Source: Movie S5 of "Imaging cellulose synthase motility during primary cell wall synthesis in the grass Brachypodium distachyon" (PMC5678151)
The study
The authors made Brachypodium distachyon lines expressing GFP-tagged cellulose synthase subunits (CESA), filmed the tagged complexes in living seedlings, and compared them with Arabidopsis thaliana, with and without inhibitors of cellulose synthesis, microtubules or actin.

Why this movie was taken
It is the cellulose synthesis inhibitor case. The mesocotyl (first stem internode) of a dark-grown seedling, about 3 days old, was treated with 5 µM dichlorobenzonitrile (DCB) for 150 min. The single grey channel is mEGFP fused to the N-terminus of BdCESA3, driven by a maize ubiquitin promoter in a wild-type background. Imaged on a TIRF microscope (60x, 1.45 NA objective) at a sub-critical angle, giving a thin layer at or near the plasma membrane; the authors note that labelled Golgi bodies and vesicles in the cytoplasm can also come close to the membrane. 150 frames, 0.5 s exposure, one every 1.6 s, about 4 min in all; played at 45 times real time. No scale bar or clock in the frames.

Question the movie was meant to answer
How do GFP-CESA3 particles behave in mesocotyl cells during DCB treatment?

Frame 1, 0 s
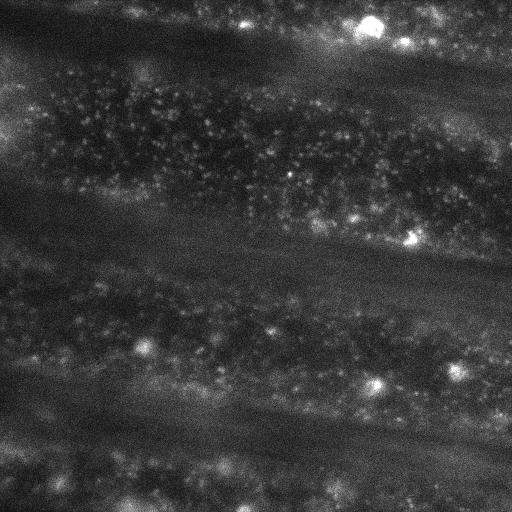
Elongated mesocotyl cells lie side by side, each building its outer wall with cellulose synthase complexes. These multi-subunit enzymes sit in the plasma membrane, draw UDP-glucose from the cytoplasm and extrude glucan chains that crystallise into microfibrils. In Arabidopsis, Golgi bodies and small vesicles deliver the complexes, cortical microtubules often guide them, and the growing microfibril, anchored in the wall, is thought to push each complex through the membrane at a few hundred nanometres per minute or less. Speed therefore serves as a proxy for synthesis. DCB, a cellulose synthesis inhibitor whose direct target is unsettled, tests whether that link holds in a grass.

After 150 min in DCB, GFP-CESA3 has not been cleared from the cell cortex: the best-focused cell still carries dense, small puncta, probably membrane complexes. Their density is about three-quarters of that in an untreated cell of the same study (Movie S1), but they are only half as bright, and they show none of that cell's alignment into rows. One cell of each cannot show that DCB causes these differences. The larger, brighter bodies, some near the cell margins, are probably Golgi or other CESA-containing compartments beneath the membrane; the largest may be clusters. The dark bands between cells are probably where the curved surfaces fall away from the thin illuminated layer, not membrane lacking CESA.

One frame cannot show whether the complexes are moving.

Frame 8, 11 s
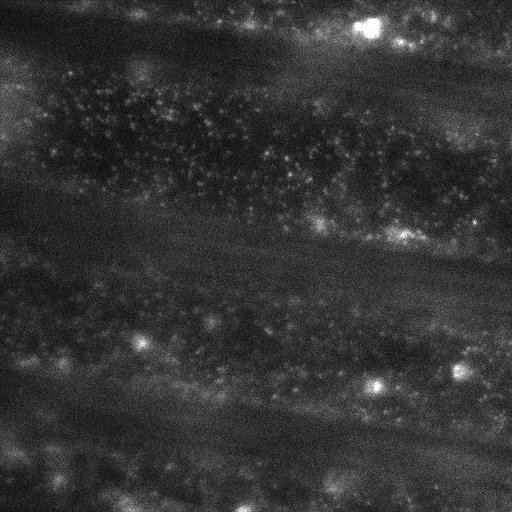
Two CESA3 populations begin to separate by how they behave. The cytoplasm beneath the membrane is still moving after 150 min in DCB: at the lower margin of the best-focused cell, a compact bright body loosens and reshapes within seconds, ending as several smaller bodies strung along the edge, while a neighbouring spot vanishes by 3 s, is back by 6 s and is gone again by 11 s. That is too fast for synthesis-driven movement and supports the earlier reading of a cluster of Golgi or other CESA compartments, probably jostled by actin-myosin and passing in and out of the illuminated layer. Not all large bodies are so active: in the cell below, two near neighbours only wobble, perhaps tethered or in quieter cytoplasm, while a third, farther along, starts to slide at about 10 s.

The dense small puncta largely keep their pattern, with some flickering, as membrane-held complexes should. This does not yet show inhibition: at 250 nm per minute, an uninhibited complex would advance only about 50 nm in 11 s, too little to see here.

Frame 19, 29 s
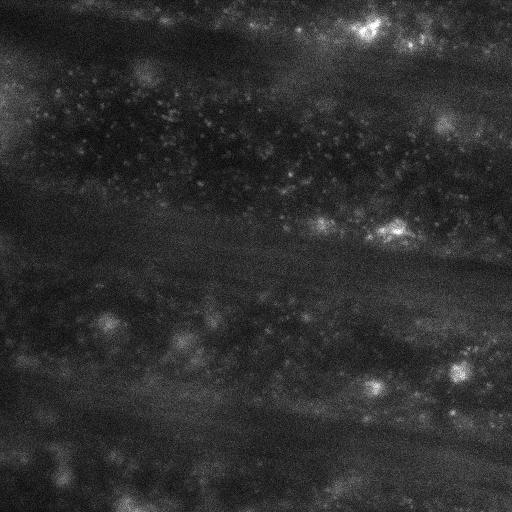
CESA-carrying organelles are still travelling beneath the membrane after 150 min in DCB. In the cell below the best-focused one, the large body that had begun to slide moves steadily along the cell for the whole 18 s, then dims and blurs as it probably sinks out of the illuminated layer. A diffuse body rises into view behind it by 26 s and shifts roughly the opposite way, while two others nearby stay in place. Such independent movement rules out whole-sample drift and suggests individual actin-myosin transport, with some bodies paused or tethered.

In the uppermost cell, the bright mass opens into a ring with a dark centre at 22 to 26 s, then loosens. GFP-CESA at the rims of Golgi cisternae looks like this in Arabidopsis, although several bodies around a gap could too.

The small puncta keep many recognisable groupings while dimming slightly, probably through bleaching or focus. An untreated complex, at the authors' mean of about 164 nm per minute (PMC5768717), would cover only about 80 nm in 29 s, so slowing cannot be judged yet.

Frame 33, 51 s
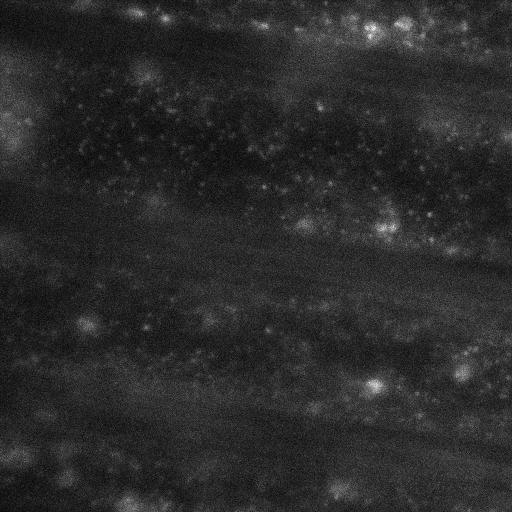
Cortical CESA organelles keep gathering and dispersing during DCB treatment. At the lower margin of the best-focused cell, the bright cluster tightens at 32 s, spreads into haze and faint strands by 40 s, then partly re-forms near the same place by 51 s. At its upper margin, a haze condenses into a compact bright body by 34 s, holds its place for about 12 s and is gone by 51 s, so a compartment probably rose to the membrane, paused and sank. A sharp, bright punctum near the lower cluster at 40 s is absent from its position 3 s later, more like a passing vesicle than a membrane complex.

In the cell below, one body advances until about 37 s and then pauses, while another brightens at 48 s and is gone by 51 s. Two near neighbours hold their places throughout, as tethered organelles would. In the uppermost cell, the ring resolves into separate spots, weakening the single Golgi cisterna reading.

The small puncta persist, dimmer, and barely move. Over 43 s, those that can be followed shift a little over half as far as puncta in an untreated cell filmed the same way (Movie S1), and without that cell's spread along the rows: a first sign that synthase is slowed.

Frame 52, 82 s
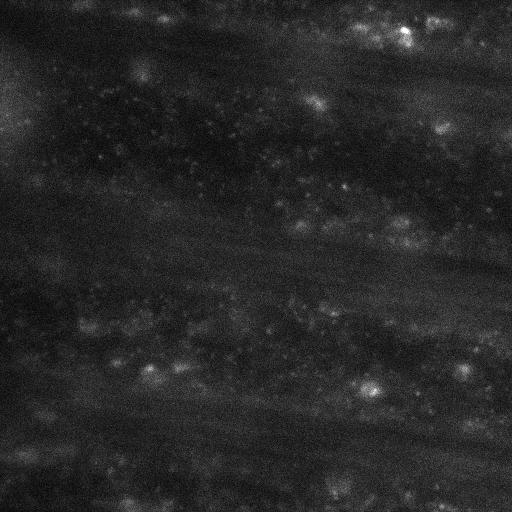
CESA compartments keep arriving at the cortex from deeper cytoplasm, so DCB has not stopped organelle traffic. In the best-focused cell, a haze near the upper margin condenses by 61 s, peaks as a sharp body at 67 s, blurs at 72 s, then partly returns, at the same place where one surfaced at 34 s; that site may be a repeated stopping point. A second, elongated body emerges farther along that margin from 72 s. The lower cluster disperses, then passes through streaked and curved forms before becoming hazy again, consistent with compartments being pulled along actin.

In the cell below, one long-stationary body fades while others appear nearby, yet the two near neighbours still hold position, strengthening the case for tethering.

A bright punctum that appears by 72 s in the best-focused cell stays put through 82 s. It could be a tethered CESA vesicle or a newly delivered complex; its brightness favours neither.

The small puncta now differ clearly from untreated ones. Over 77 s, those that can be followed move about a third as far as in Movie S1, so the complexes have slowed strongly. In Arabidopsis, DCB immobilises them in the membrane (PMC5768717). Fewer are resolved, but they began faint and puncta bleach in the untreated cell too, so this loss cannot be read as removal.

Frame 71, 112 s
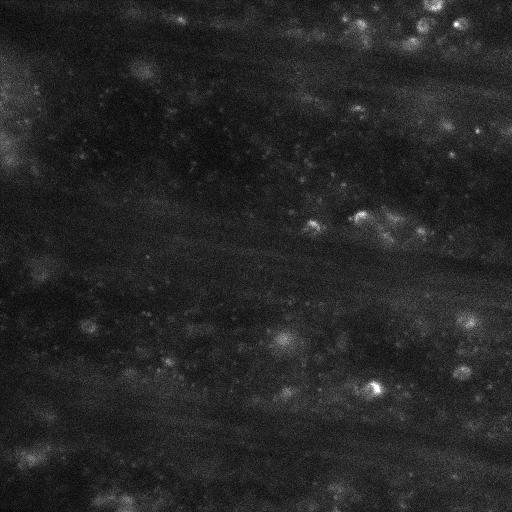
The large bodies now look more like individual Golgi stacks. In the uppermost cell, the bright mass separates into several small rings with dark centres. At the lower margin of the best-focused cell, a sharp body appears at 91 s, becomes a string by 102 s, and includes a bright crescent by 107 s. CESA at the rims of tilting cisternae would produce such rings and arcs. This revives the Golgi reading I weakened at 51 s, though for separate small stacks rather than the earlier larger ring.

In the cell below, the two tethered neighbours stay put while one brightens into a crescent, so a stack can probably turn without travelling. Two others rise from deeper cytoplasm.

A bright punctum there holds its place from 86 to 107 s, then disappears, suggesting a tethered vesicle that leaves or empties. The punctum seen from 72 s stays in place but fades towards its neighbours' brightness, which fits delivery of a complex, or bleaching. Neither advances measurably, though an untreated complex would have moved less than its own image width. The group says more: small puncta followed from 40 to 98 s moved only about a third as far as untreated ones, so the slowing continues.

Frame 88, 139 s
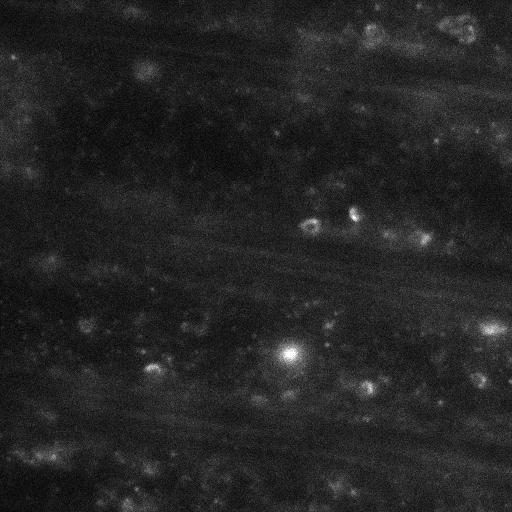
A Golgi stack at the lower margin of the best-focused cell turns while it slides a short way along the margin and back. It goes from crescent to closed ring by 117 to 125 s, advancing about one of its own diameters, narrows to a bar at 130 s, then reopens into a ring and retreats by rather more than it had advanced by 139 s. A disc carrying GFP-CESA3 at its rim and tilting between face-on and edge-on would do this, the strongest support yet for the Golgi reading. The short range of the slide suggests a slack tether.

In the uppermost cell, adjoining rings creep along together, as linked stacks might. In the cell below, one ring shifts between 117 and 122 s, then holds: stop-and-go movement under DCB. A glowing body fades there from 122 s, and by 139 s a brighter one sits close by, probably risen from deeper cytoplasm.

Beside one long-held stack, a small punctum appears on one flank at 122 s and the opposite flank at 130 s. These could be vesicles leaving or merely passing.

One punctum near the upper margin of the best-focused cell dims without measurable displacement. That fits a stalled complex, but a tethered vesicle would look the same.

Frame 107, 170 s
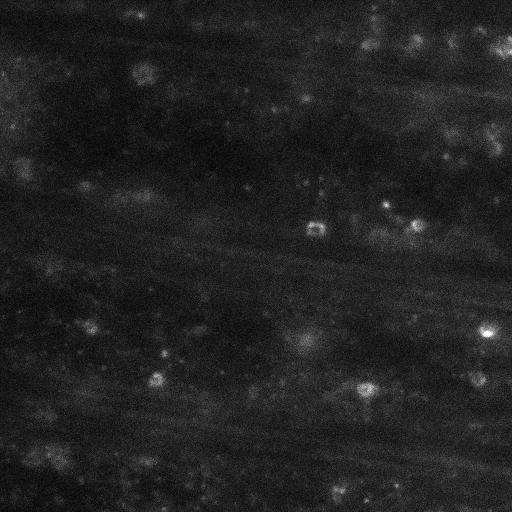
A group of Golgi stacks in the uppermost cell travels along the cell, showing that DCB leaves long-range organelle transport running. The adjoining rings advance by roughly two ring-widths between 139 and 160 s, then slow. If a stack is about a micrometre across, as in other plants, that is several micrometres per minute, far too fast for synthesis-driven movement and probably myosin hauling along actin. The stacks in the cell below keep their places meanwhile, so nearby cells differ in how much of their Golgi is tethered.

At the lower margin of the best-focused cell, the long-held ring flattens, arches and reopens almost in place, extending the evidence for a tilting stack. Its neighbours reshape too, one opening from a compact spot into curved pieces.

The glowing body in the cell below fades at 149 s, is bright again slightly farther along by 154 s, and fades by 170 s: either one body bobbing in depth or a replacement.

Beside a held stack, a small punctum stays for most of the interval, favouring tethering over mere passage. Few membrane puncta remain traceable, but those followed from 72 to 168 s have moved about a third as far as untreated ones, so slow synthase and fast Golgi coexist in the same cell.

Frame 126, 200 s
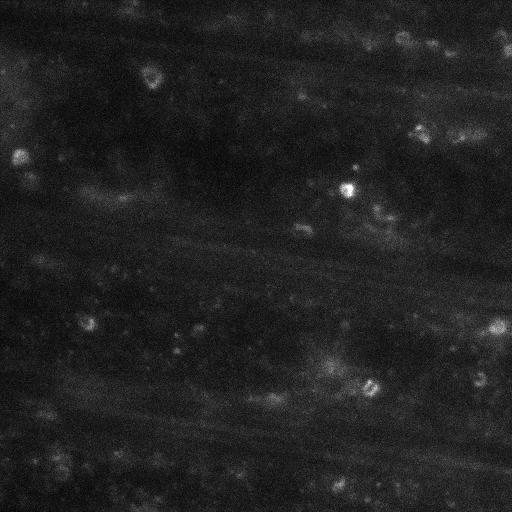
A Golgi stack leaves the lower margin of the best-focused cell and travels for the whole 30 s, a ring at 170 s, lost in a crowd at 176 s and compact again from 179 s. It covers roughly five of its own diameters, about 10 µm per minute if a stack is near 1 µm across, along the cell and away from the margin. That is probably myosin-driven. A small CESA3 punctum leads it along the same path, linked to it at times by a short strand (173 to 184 s), and stops after about three ring-diameters near 195 s as the stack closes in. In Arabidopsis, moving Golgi can draw out membrane tails that yield small CESA compartments (PMC10656550), but there the tail end is anchored; a vesicle on the same actin track would also fit.

Neighbouring bodies bunch beside the stack, then trail as arcs. In the uppermost cell, a ring holds still until 190 s, then jumps ahead by 195 s. In the cell below, one stack is gone by 174 s, while three others stay near their places, so being held is local and reversible. The punctum beside the vanished stack remains but shifts slowly, weakening the tethering reading.

A haze long fixed at the upper margin of the best-focused cell has sharpened into a ring without moving, probably because the focal plane is sinking deeper. Membrane puncta are now very faint.

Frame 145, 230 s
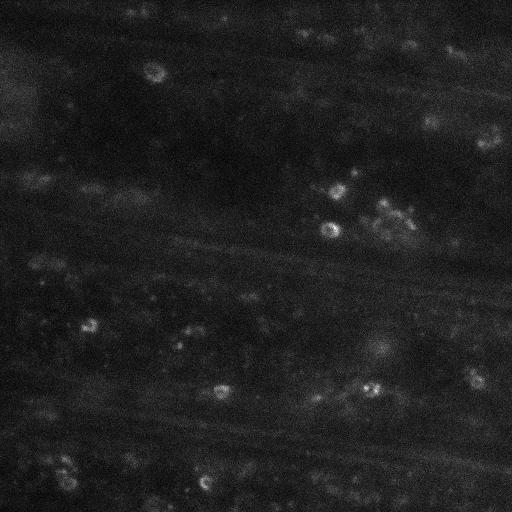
The Golgi stack that was running at 200 s reverses. It pushes on for over one diameter, passing the small CESA3 punctum that had led it, until about 210 s, then draws back by a similar distance by 230 s. The punctum hardly shifts, so it is now held on its own while the stack moves freely past it. A myosin-driven organelle that lets go of its track, or a tether pulling it back, could reverse like this.

The long-held stack at the lower margin loosens: it fades at 214 s, reappears farther along by 221 s as a bright bar, and opens into a full ring by 230 s, nearly two diameters from its start. It probably dipped, slid and tilted face-on, so its tether is also temporary. Bodies beside it regroup into a beaded arc.

In the cell below, three stacks still hold place. One rim resolves into bright spots around a dark centre, perhaps budding sites, though noise could break it up similarly. Another stack surfaces at that cell's lower margin by 221 s.

Organelle traffic thus continues under DCB. Membrane puncta are mostly too faint to follow, and organelles and wall striations are crisper than before, so the focal plane has probably sunk below the membrane.

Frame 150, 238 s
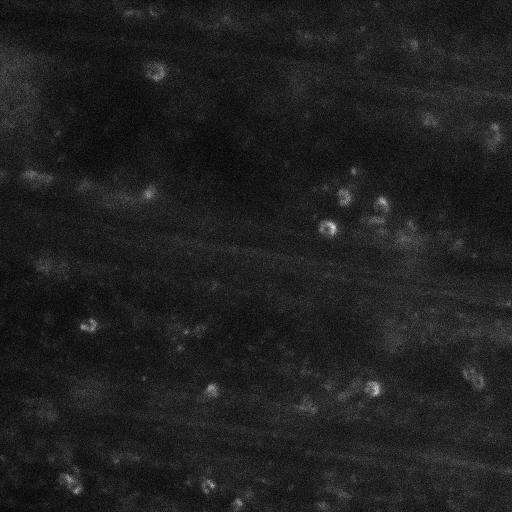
The Golgi stacks at the lower margin of the best-focused cell separate again. Their beaded arc draws into a line at 232 s and breaks into arcs and bars, and by 237 s one piece has become a distinct ring, so the arc was probably several crowded, tilted stacks.

In the cell below, the stack that surfaced by 221 s rises about a diameter toward that cell's upper margin until 235 s, then comes back and slips about half a diameter along the cell, moving fastest in the last few seconds. It may be on a slack tether. Its neighbour's separate rim spots merge into a more even ring, weakening my budding-site suggestion. Sharp puncta nearby last only seconds, like passing vesicles.

Golgi movement therefore persists throughout this DCB movie, while the membrane complexes barely moved for as long as they could be followed: about a third of the untreated displacement over 58 to 96 s, with no rows. In the authors' tracking, the untreated mean is roughly 160 nm per minute (PMC5768717) and DCB about halves it. A third in one cell agrees in direction; residual creep cannot be told from position error here, so strong slowing is shown but full arrest is not.

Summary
Mesocotyl cells build cellulose with plasma-membrane synthase complexes that extrude microfibrils and are thought to be pushed along by that synthesis. Golgi bodies and vesicles supply the complexes. At 0 s, after 150 min in DCB, the best-focused cell still carries dense GFP-CESA3 puncta, probably membrane complexes, without the rows seen in the untreated cell of Movie S1. They hardly move while they can be followed, and fade: about two-fifths are still detectable at 102 s and under a fifth at 205 s, mostly through bleaching, with focus drift later; real loss is not excluded.

Larger bodies resolve increasingly into rings, crescents and bars from about 112 s, best read as Golgi stacks carrying CESA3 at their rims and tilting. They remain active: clusters gather and disperse (11 to 82 s), grouped rings travel along the uppermost cell (139 to 160 s), and one stack runs about five diameters (170 to 200 s), goes on to about 210 s, then reverses. Others stay parked, one for the whole movie. The pace is probably set by actin and myosin, which are not labelled here. Organelle transport therefore continues while synthase movement is slowed.

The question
The movie answers largely. After 150 min in DCB, many cortical GFP-CESA3 particles remain (0 s), so the drug has not cleared them. Small puncta nearly hold their places: those followed for 58 to 96 s move about a third as far as puncta in the untreated cell of Movie S1, and less than half as far as those in the latrunculin-treated cell of Movie S6, both filmed with the same timing. Golgi-sized bodies meanwhile move, pause and change shape (139 to 238 s), so the slowing is not a general halt. The authors' untreated mean is about 164 nm per minute (PMC5768717), and their DCB mean about half that. The comparison here is one cell each, limited to puncta bright enough to follow, and residual creep is near the position error, so it shows strong slowing, not full arrest. Fading puncta cannot be counted as removal.

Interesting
First, parked and running Golgi stacks coexist. One stack in the cell below keeps its place from 0 to 238 s, while another in the best-focused cell runs, then backs up by over a diameter. Local, reversible tethers seem likely (fairly confident of the behaviour, less of the cause). Test: label actin, microtubules and ER with a Golgi marker, depolymerise each filament system, and compare untreated cells.

Second, membrane puncta fade while stacks stay visible. Puncta also lose most of their brightness in Movie S1, only a little more slowly, so bleaching probably explains most of it; these started half as bright. Late in the movie fixed stacks and wall striations sharpen, so a deeper focal plane probably adds to it. Whether DCB also slows replacement is unknown. Test: bleach a membrane patch and measure recovery with and without DCB, using a membrane marker to hold focus.

Third, a small CESA3 punctum leads the running stack from 170 s, at times joined to it by a strand, stops near 195 s, and stays put while the stack passes it and draws back. It could be a small CESA compartment pulled from the stack, as in Arabidopsis (PMC10656550), or a vesicle sharing its track and then caught at the cortex; the association may be chance. Test: two-colour imaging with trans-Golgi, vesicle and microtubule markers, scored against randomised positions.

